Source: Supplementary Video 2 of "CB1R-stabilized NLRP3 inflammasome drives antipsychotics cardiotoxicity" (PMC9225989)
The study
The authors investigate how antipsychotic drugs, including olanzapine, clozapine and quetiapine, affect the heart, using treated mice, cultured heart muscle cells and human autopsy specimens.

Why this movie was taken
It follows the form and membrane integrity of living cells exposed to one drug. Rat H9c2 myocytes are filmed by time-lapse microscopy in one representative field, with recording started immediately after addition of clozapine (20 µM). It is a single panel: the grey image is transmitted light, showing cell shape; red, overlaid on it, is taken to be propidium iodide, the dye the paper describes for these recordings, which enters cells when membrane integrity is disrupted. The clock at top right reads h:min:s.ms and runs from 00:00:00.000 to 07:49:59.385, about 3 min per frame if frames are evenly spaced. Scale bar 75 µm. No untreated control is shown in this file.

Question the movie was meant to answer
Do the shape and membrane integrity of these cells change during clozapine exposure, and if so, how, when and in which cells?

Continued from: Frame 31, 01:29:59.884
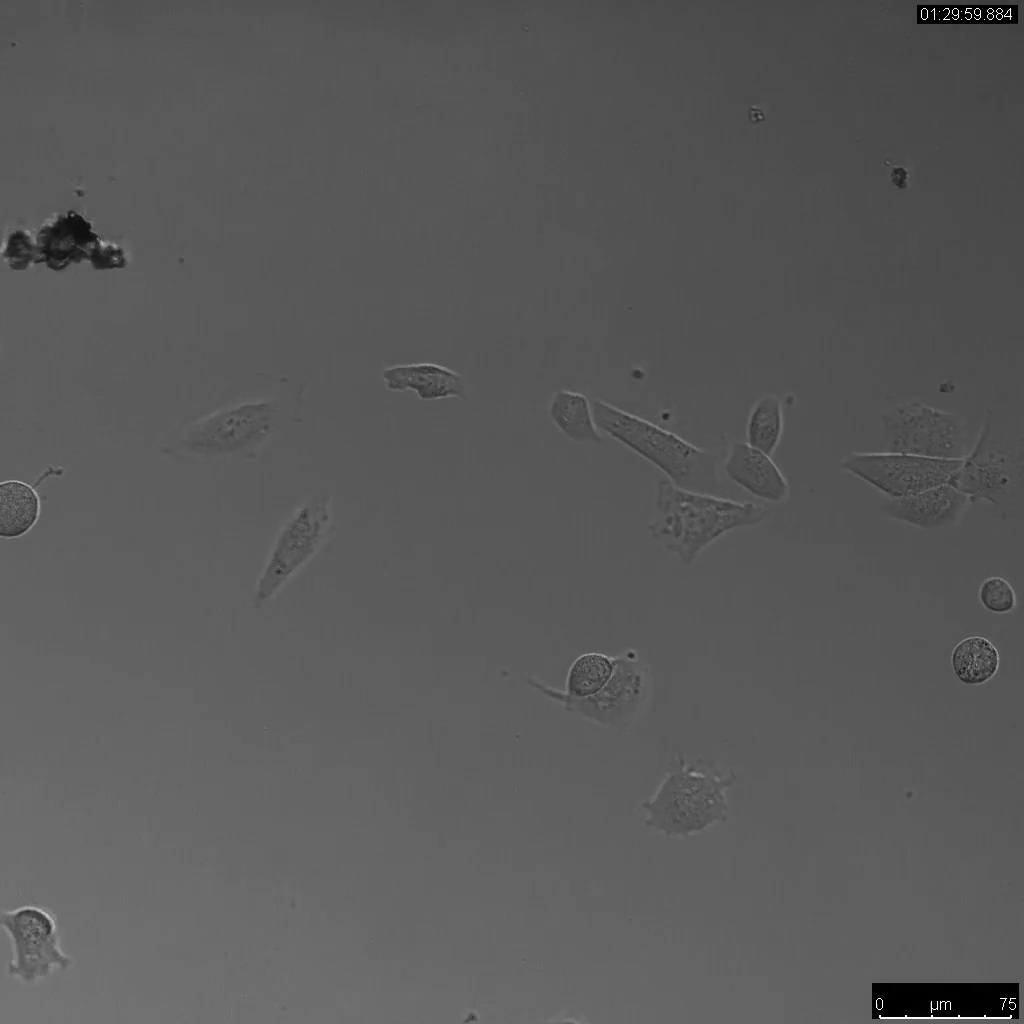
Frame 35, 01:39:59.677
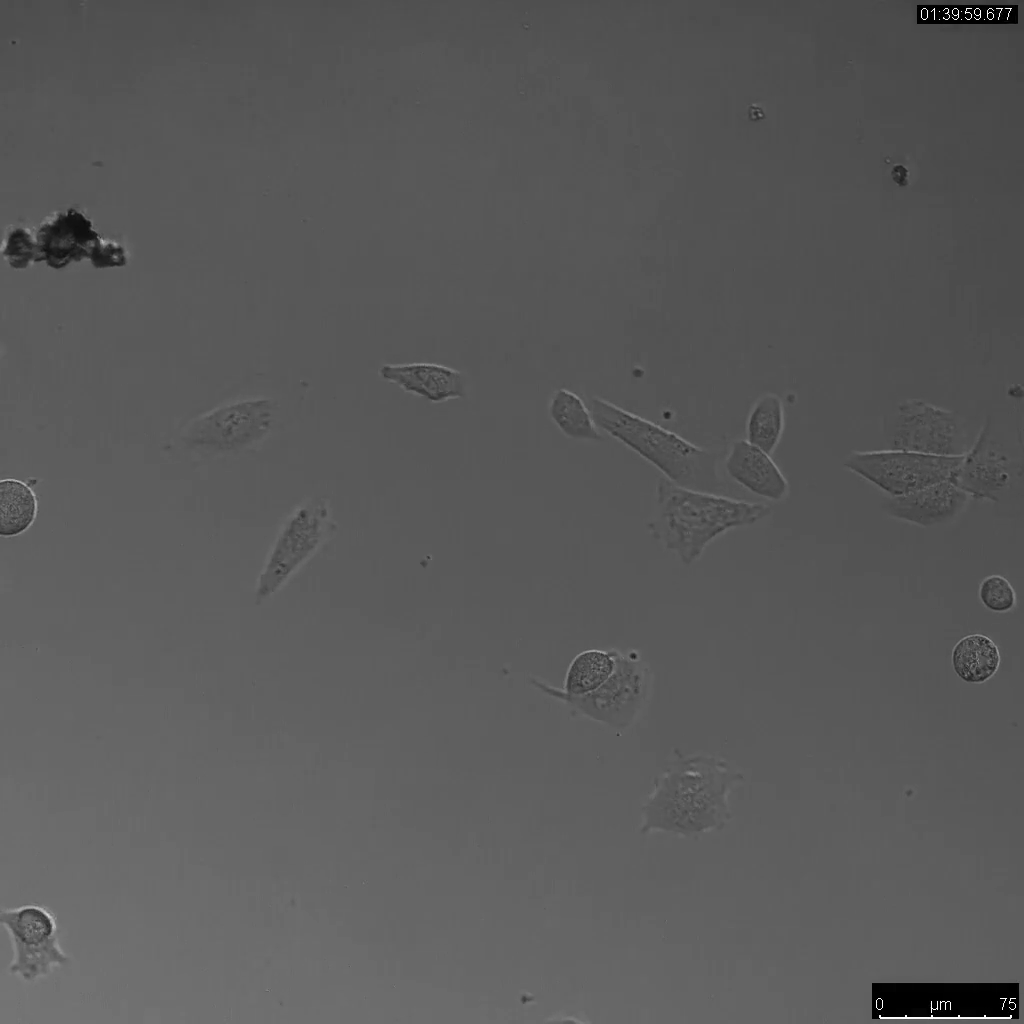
The spindle cell has largely reversed the disturbance seen at 90 minutes, so that episode now looks more like remodelling than the start of injury. Its notched, lobed side is already smooth by 95 minutes, and by 100 the cell is longer again, with one end drawn into a narrow neck tipped by a small knob. Smoothing this fast suggests its actin cortex still contracts and repairs itself, although the knob could be a persistent bleb or a new protrusion.

The angular cell at the field's edge, spreading until about 75 minutes, is now gathering its body into a dense dome, while a flat foot stays stuck to the dish. Contraction of the cell body over surviving adhesions would do this.

The edge cell has reeled in nearly all of its thread, leaving a nub on its surface, which fits continued retraction of a detached tether. The former sphere keeps spreading: its margin has advanced between the spikes, so they project less, as expected when lamella fills in between early adhesions.

The flat, isolated cell has lost its faint trailing extensions, probably by retraction. Groups stay in contact, the two spheres remain round, and no propidium iodide signal appears, so there is still no detectable membrane leak.

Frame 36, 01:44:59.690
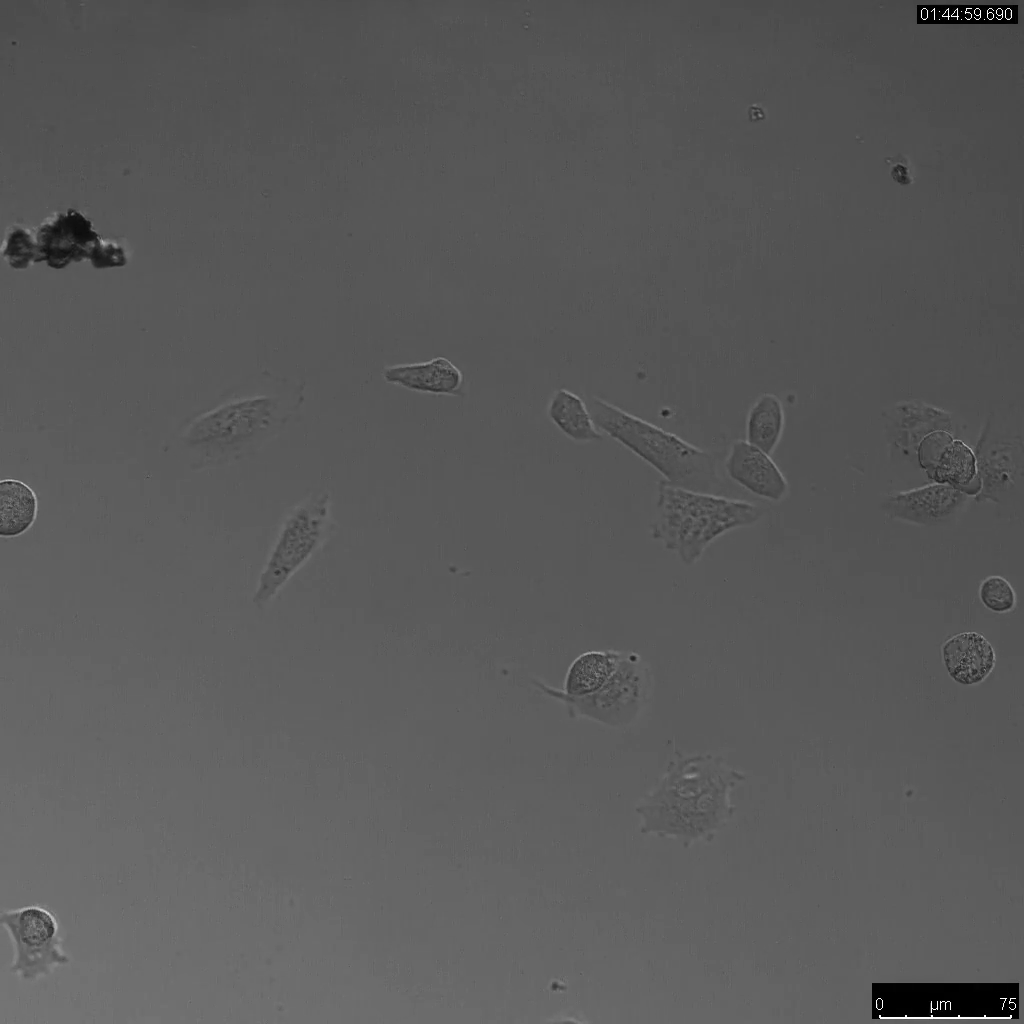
One cell in the four-cell cluster has abruptly collapsed, the sharpest change yet in a well-spread cell. Its tapered body, about 65 µm long, has become a compact, lobed mass about 35 µm across beside its neighbours, which stay flat. Loss of adhesion with strong actomyosin contraction probably pulled it in, while pressure pushed membrane out as large blebs. With no propidium iodide signal, this fits early apoptotic blebbing better than lytic rupture. Reversible detachment remains possible; mitotic rounding is less likely because it usually gives a smoother sphere.

The spindle cell has swapped its jagged far end for a smooth, domed bulge, so its remodelling continues and I may have called its recovery too early. The larger of the two round cells, the one that began with bulbous protrusions, has widened from about 26 to 30 µm in five minutes and lost its perfect outline. It may be flattening, but a step this quick in a cell that has never spread also fits water entry.

Elsewhere the flat, isolated cell has regained faint extensions, so their loss was temporary, and the former sphere keeps its broad, spiky margin. Responses are now diverging between cells, without detectable leakage.

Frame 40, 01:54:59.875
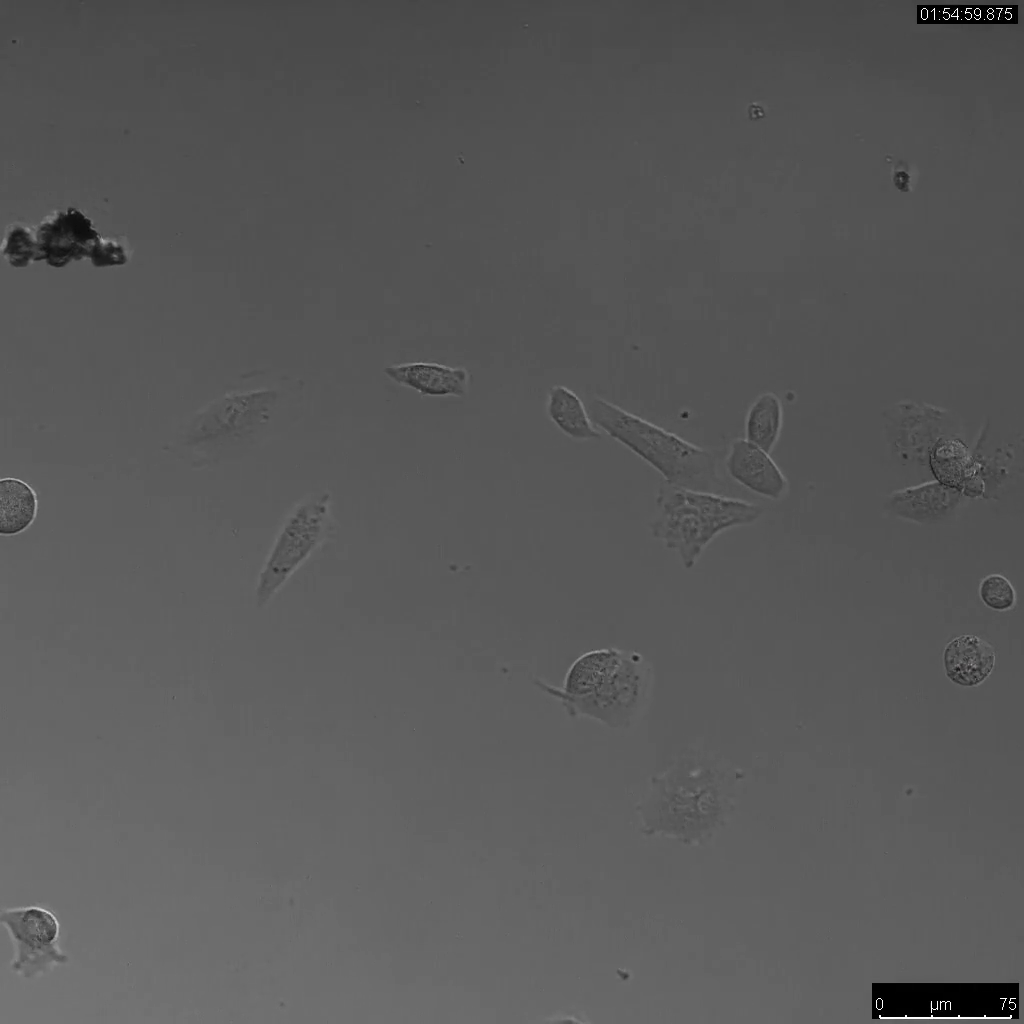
The first trace of propidium iodide appears at 115 minutes, as a small patch inside the larger round cell, almost too faint to see and present in no other cell. That cell widened ten minutes earlier and a clear zone is forming at one side, so volume control and membrane barrier are probably failing together, with swelling detectable first.

The collapsed cell in the cluster excludes dye and is blebbing dynamically without respreading. By 110 minutes its lobes have been replaced by a rounded, granular body with smooth blebs, the largest spherical, and by 115 these have given way to small, irregular lobes beside a compact oval body. Such rapid turnover suggests its cortex still tears and contracts, which continues to fit early apoptosis better than rupture, although reversible detachment remains possible.

The spindle cell shows that blebbing can be reversed: its domed end flattens by 110 minutes while a small bleb appears at the opposite end, and by 115 that end is pointed again. Repeated bulging and repair now describes this cell better than steady injury.

In the granular pair, the inner boundary has faded and the dome has broadened, perhaps as the domed cell flattens over its neighbour, which weakens my two-cell reading. The flattest cells look fainter, through thinning or a slight focus change.

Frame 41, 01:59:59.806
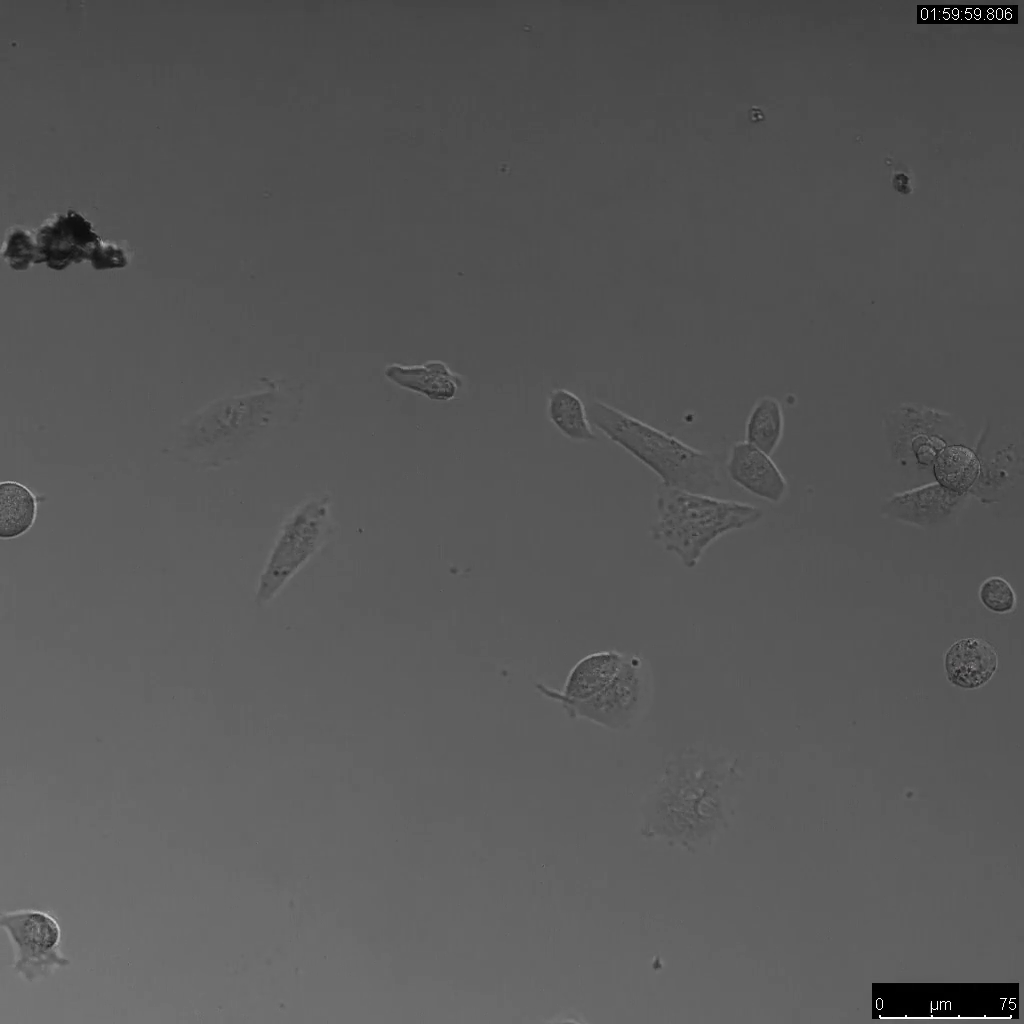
The collapsed cell in the cluster is still blebbing vigorously two hours into clozapine, and the weak point in its cortex has moved. The small lobes on one side have gone, the body has rounded into a granular sphere about 25 µm across, and a cluster of smooth, round blebs now bulges from the opposite side. Switching sides within five minutes implies that old blebs were retracted or shed while pressure broke through elsewhere, which probably still needs active actomyosin. Its flat neighbours do not follow it, so the collapse remains specific to that cell.

The spindle cell has entered another blebbing episode: its recently pointed end now carries rounded lobes on both flanks, while its other end keeps its taper. Repeated relapse suggests unstable adhesion or cortex there.

A sharp boundary again crosses the granular pair, restoring the two-cell reading I had weakened. The spread group keeps its contacts. The faint propidium iodide trace persists only in the larger round cell, so the first leak is in a smooth cell, while the vigorously blebbing ones remain sealed.

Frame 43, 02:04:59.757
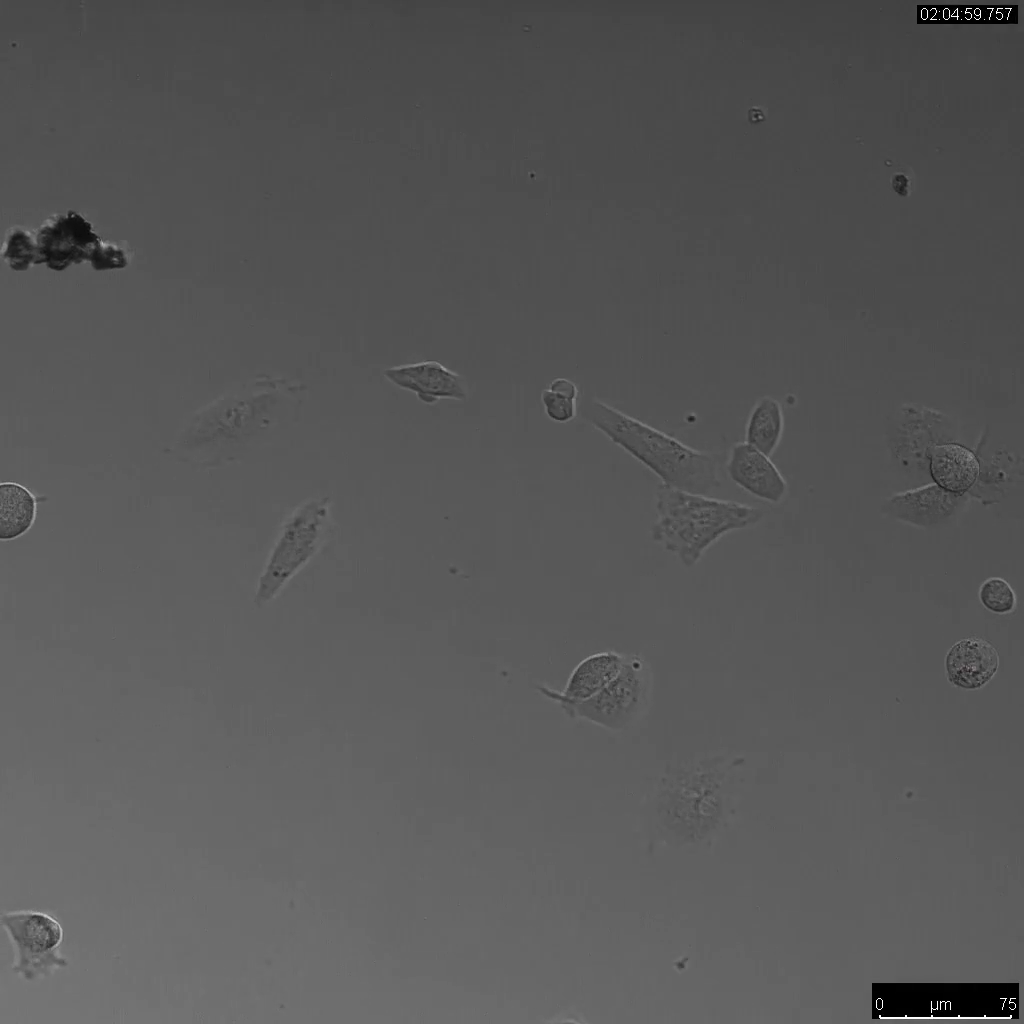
A second cell has now abruptly contracted, while the first has pulled itself smooth. The teardrop-shaped cell at the tip of the spread group has withdrawn its tail, lost contact with its elongated neighbour and rounded up, shrinking from about 35 to 25 µm long with clear, smooth blebs. Adhesion release with cortical contraction probably drives this, as in the earlier collapse, and the neighbour keeps its shape.

The earlier collapsed cell has lost its whole bleb cluster and is now a granular sphere, slightly wider at about 28 µm. With no fragments visible beside it, retraction fits better than shedding. This weakens my early apoptosis reading and reopens mitotic rounding, though apoptotic blebs can also retract temporarily.

The spindle cell has again recovered its two pointed ends, keeping one small side bleb. Propidium iodide is still only a faint patch in the larger round cell, now with a clear, granule-free crescent along one side. Both contracted cells exclude dye, so contraction and leakage are occurring in different cells.

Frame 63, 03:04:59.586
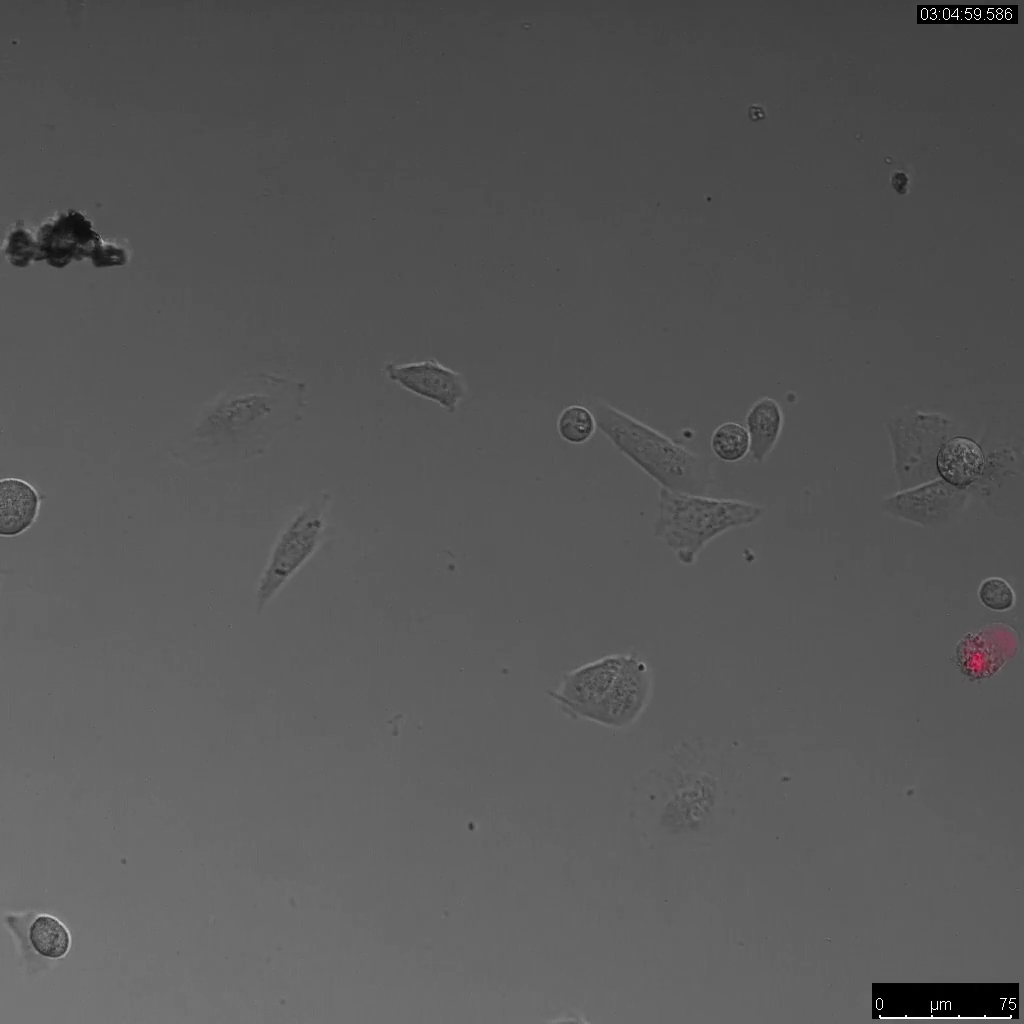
Membrane failure is now plain in the larger round cell, the one that began with bulbous protrusions, so its early smoothing was not lasting recovery. A small propidium iodide spot is obvious by 2 h 10 min, as a thin, clear bulge begins to balloon from one side. Signal then strengthens gradually and reaches the balloon by about 2 h 40 min, while dark granules stay in the body. Dye is probably binding nuclear DNA first, then RNA in the leaked cytoplasm. Swelling, ballooning and leakage fit lytic failure, though secondary lysis after apoptosis is possible.

One of the paired oval cells collapsed into blebbing lobes at 2 h 10 min and was a smooth sphere about 20 µm across by 2 h 25 min, while the teardrop cell smoothed after beaded fragments at its side disappeared by 2 h 50 min. The angular edge cell has drawn its body into a compact oval above a thin skirt. The cluster's collapsed cell remains round and undivided, weakening mitotic rounding. These contracted cells exclude propidium iodide, so rounding does not immediately bring leakage. From 2 h 15 min the spread group's lower cell blebs at one corner after another yet stays attached.

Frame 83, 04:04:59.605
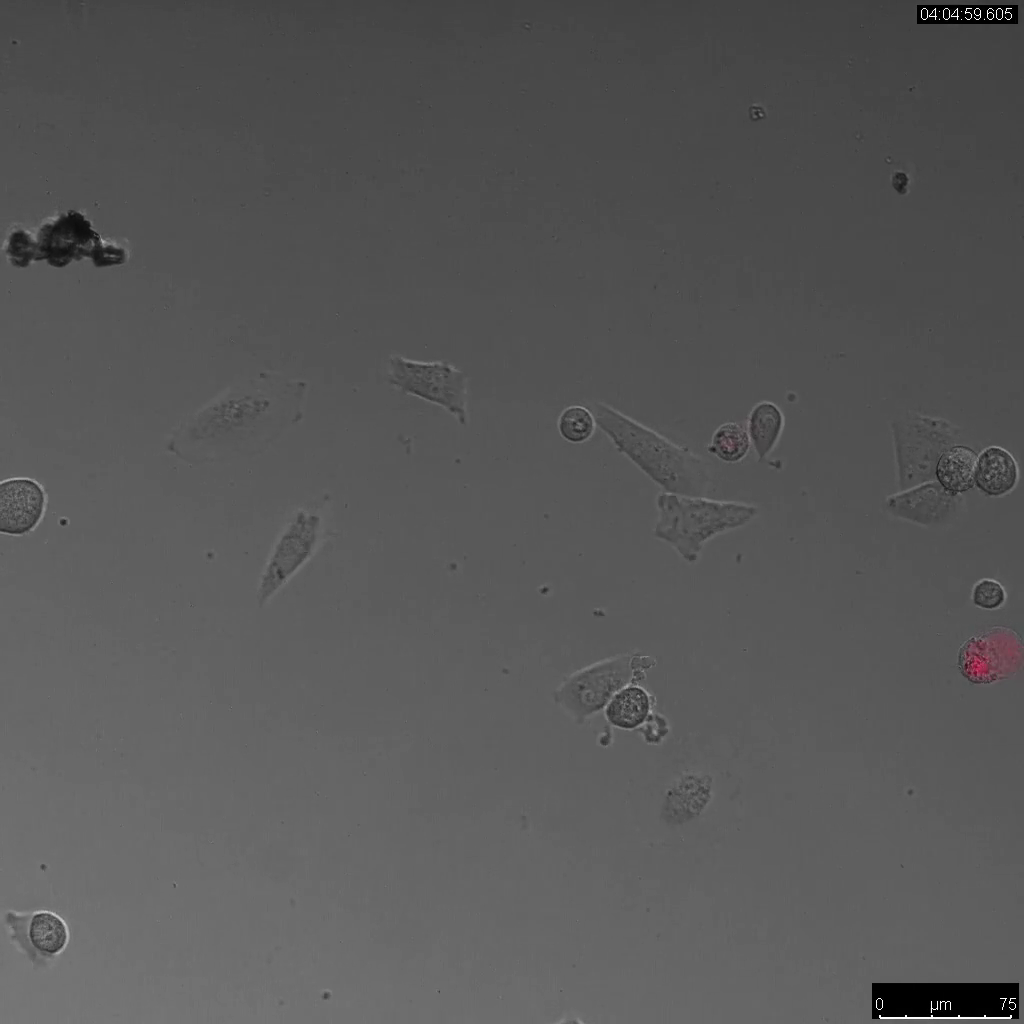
Collapse is now spreading to more of the flat cells, and rounding is followed by leakage in one cell. In the four-cell cluster, a second member has pulled in by 3 h 20 min with a stalked bleb, and by 3 h 35 min is a compact sphere beside the first; both exclude propidium iodide. One of the granular pair contracts between 3 h 30 and 3 h 35 min, with beaded, stalked blebs still around it at 4 h 05 min. Its partner stays flat and shows what looks like a nucleus of its own, which strongly supports the two-cell reading. The pale flat cell nearby, the former sphere, also withdraws its thin margin.

The paired cell that collapsed at 2 h 10 min gains weak, patchy propidium iodide, barely detectable at 3 h 25 min and visible from about 3 h 35 min, over an hour later. It carries only a small, transient bleb, unlike the first leaking cell, whose swollen side has enlarged. Delayed leakage after rounding could be secondary lysis after apoptosis, but dye alone cannot show this.

The spindle cell broadens meanwhile, so the response remains uneven.

